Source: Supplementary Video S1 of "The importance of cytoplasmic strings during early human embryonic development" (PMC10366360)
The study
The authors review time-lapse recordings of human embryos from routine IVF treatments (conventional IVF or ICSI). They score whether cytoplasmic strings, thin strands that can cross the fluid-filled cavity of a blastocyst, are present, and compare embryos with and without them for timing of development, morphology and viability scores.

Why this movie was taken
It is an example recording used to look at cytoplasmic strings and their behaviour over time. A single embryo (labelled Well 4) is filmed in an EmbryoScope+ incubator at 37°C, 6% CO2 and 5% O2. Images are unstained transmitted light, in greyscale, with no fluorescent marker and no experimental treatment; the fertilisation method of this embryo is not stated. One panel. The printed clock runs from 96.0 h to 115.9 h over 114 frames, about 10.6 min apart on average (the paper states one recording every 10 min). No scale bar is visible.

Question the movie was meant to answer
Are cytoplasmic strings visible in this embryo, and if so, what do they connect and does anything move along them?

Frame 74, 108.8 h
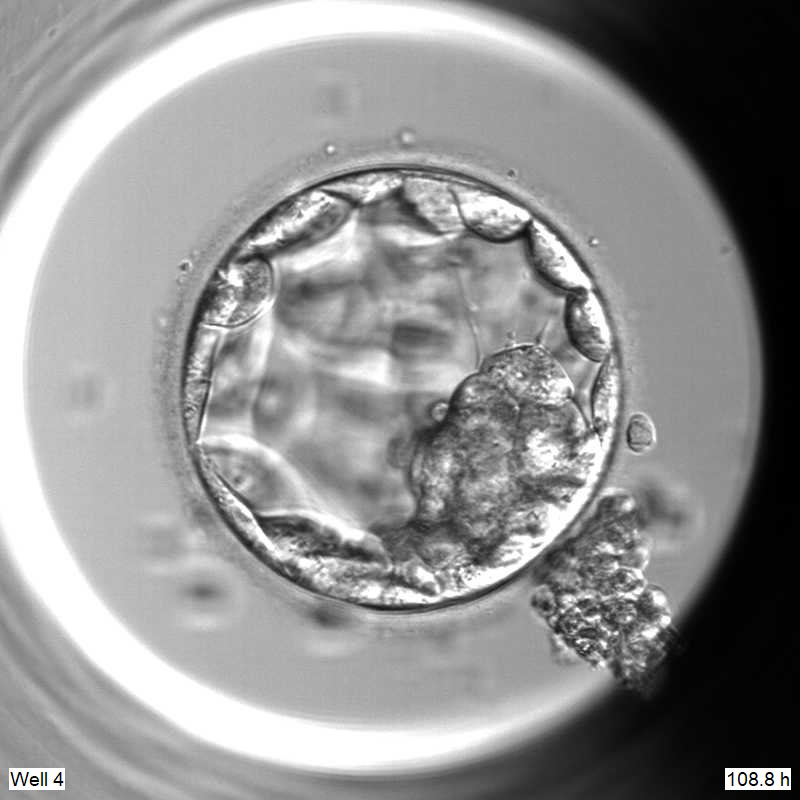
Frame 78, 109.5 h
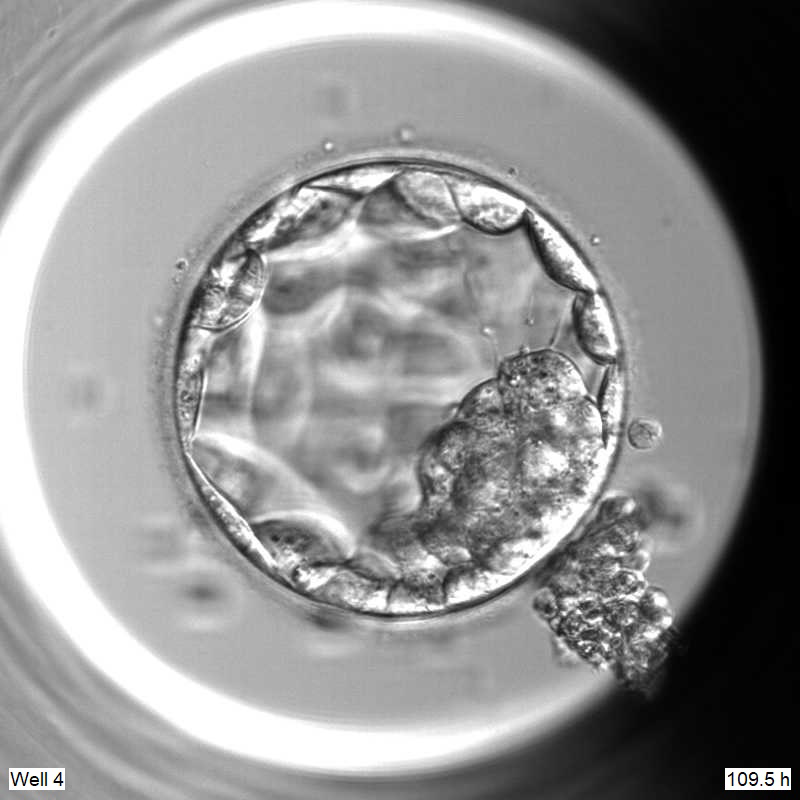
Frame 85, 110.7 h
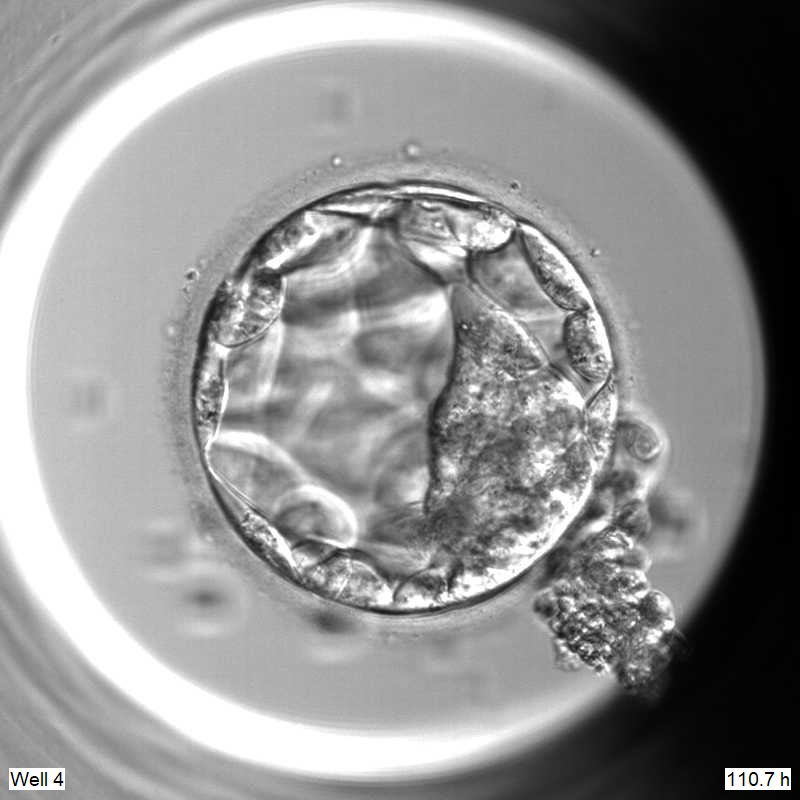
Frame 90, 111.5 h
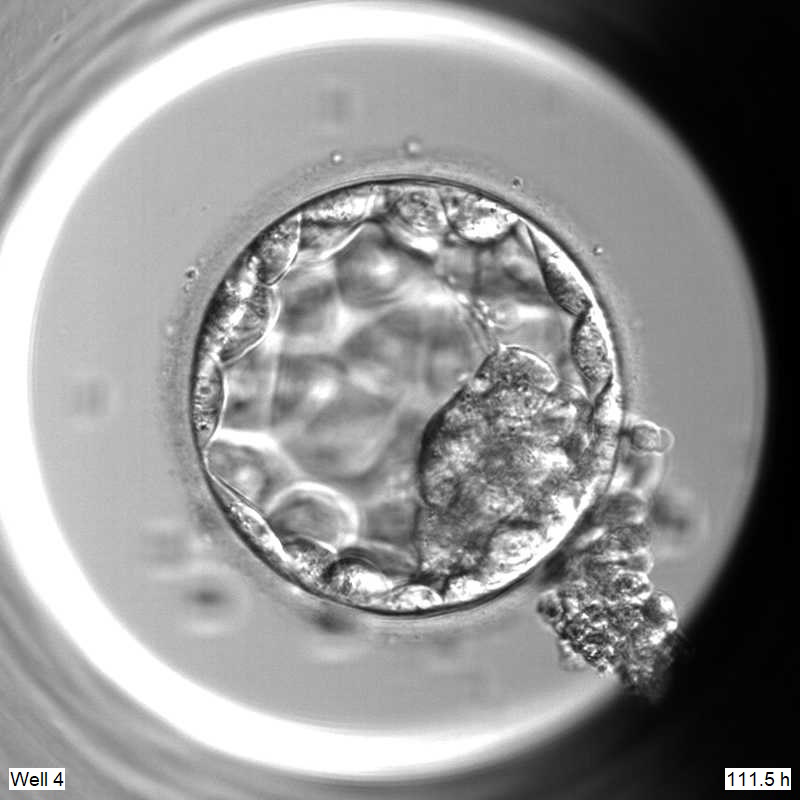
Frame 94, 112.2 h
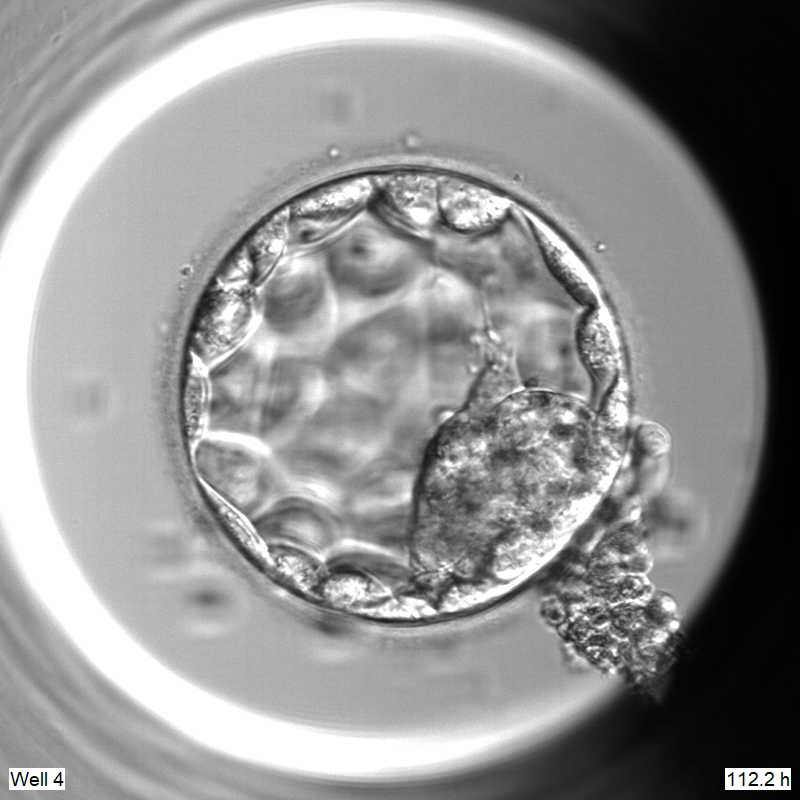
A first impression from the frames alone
The inner cell mass reversibly stretches toward the roof along its strings, joins it, then lets go. Seen: the crown flattens between sharp string feet by 110.0 h, tapers to a cone, joins a roof cell by a broad bridge at about 110.7 h, then rounds up again by 111.5 h with strands behind it. Stretching starts while the embryo is still widening, so deflation did not start it. The roof cell is also drawn to a point, so both ends seem loaded. Inference: strings or crown cells may carry actomyosin tension that can move the inner cell mass, a mechanical role beyond vesicle traffic. Rivals: crown cells crawling along strings, a shape change linked to the lobe emerging outside the zona, or the mass tilting through the focal plane.

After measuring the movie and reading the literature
Embryo's inner cells stretch, then pull back
In one human blastocyst the top of the inner cell clump was drawn to a point toward the cavity wall over about 40 minutes, starting shortly before a measurable but partial deflation; it joined the wall as the embryo shrank and was round again within the next hour.

No test of tension was possible: string length and straightness were not traced, no string was cut, and only one focal plane of one embryo is available. What follows is a well-seen event with an untested cause.

A human blastocyst is a fluid-filled shell with an inner cell mass on one side; thin strings can cross the cavity to the wall. Here the crown of that mass, domed at 109.1 h, is flat between pointed feet by 110.0 h, a column at 110.1 h and a cone at 110.3 h. The cone points at a wall vertex that is itself drawn inward. A broad bridge joins them until 111.0 h; by 111.5 h the crown is round again. Drift, splicing and refocusing do not explain frames 79-84.

The first reader said that deflation did not start the stretch. Measured outer radius was still rising, 231.1 to 233.0 px, while the apex rose about 23 px; the radius then fell to 210.0 px while the apex rose 34 px more. So the start precedes measurable deflation, but most of the stretch and the contact happen during it. Even the start is not clean. A lobe herniated beside the inner cell mass between 109.8 and 110.0 h, just before the apex rose, and growth had nearly stopped by 110.3 h. A contraction or leak could already have begun.

Do the strings do it? The cone follows one of three strings; the other two cannot be traced at that moment. The left string looks bent at frame 79 and is lost in places at frames 80-82. Pointed feet existed hours earlier with no cone. Of three falls in radius only one made a cone, although a string was present in a later one. Against that, crown and wall taper toward each other, and area is steady until 110.5 h, which favours pulling over tilt; at the bridge the outline is about 17% larger, so overlap or tilt contributes.

I put 45% on a load-bearing connection, 33% on contraction or leak with passive strings, and 15% on crawling crown cells. Actomyosin is inference. Whether strands left after parting are new is unknown.

The source paper cites the video only for transport and sets collapse aside; its Figure 1 shows a similar pointed crown without comment. It is the nearest paper I opened; what is left as new is the time course. Ebner 2020, whose title associates strings with collapse, and a mouse study could not be opened and may already describe this. The archived focal stacks and other embryos would be the first check.

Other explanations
(1) Contraction or leak already under way, linked to the herniating lobe, with strings as passive tethers or bystanders, about 33%. For: lobe at frame 81 just before the apex rises, growth slowed by frame 83, most of the rise during collapse. Against: flat crown with pointed feet by frames 79-80, before the lobe, though similar feet occur earlier without consequence.
(2) Active extension or crawling of one or two crown cells, about 15%. For: cone filled with granules, clear tip at frames 83-84, only one string followed. Against: the wall end is pointed too.
(3) Tilt through the focal plane as the main cause, about 5%. Against: sharpness and area steady to frame 84. For a contribution: larger area in frames 85-87 and a single plane.
(4) Stage drift, splice or refocus, about 2%: checks argue against it for frames 79-84.

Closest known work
Nearest paper opened: PMC10366360 (the source). Same: strings joining inner cell mass and wall, and a pointed crown in Figure 1. Left as new: the time course of stretch, contact and release around a partial collapse, in one embryo.
PMC9366165 (opened at passages): strings and pregnancy, communication role, cites actin in mouse filopodia; no pulling in the passages read.
PMC10546075 and PMC6993169 (opened at passages): collapse and contraction are common and their mechanism unclear; no crown stretch in the passages read.
PMC11532623 (opened at passages): collapse and re-expansion may separate the inner cell mass; no separation here.
NOT OPENED: Ebner et al. 2020, whose title associates strings with spontaneous collapse (reference list), probably the closest result; Togashi et al. 2015, PMC4491087 (not in the open collection), on aberrant inner cell mass behaviour and collapse in mouse. Either could already describe this.

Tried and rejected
Texture masks of the inner cell mass merged with wall and strings; column-wise crown tracking jumped to the wall; neither is used. Kymographs were confused by moving blurred cells; one line shows a crown-like edge shifting toward the wall near frame 67 and back, which a check does not show as a cone, so it stays unresolved. Withdrawn from the first draft: that the string stays taut while shortening (never measured), and that strands after parting are new (old strings could be re-exposed). Ten searches found no description of the stretch; they cover open titles and abstracts only.

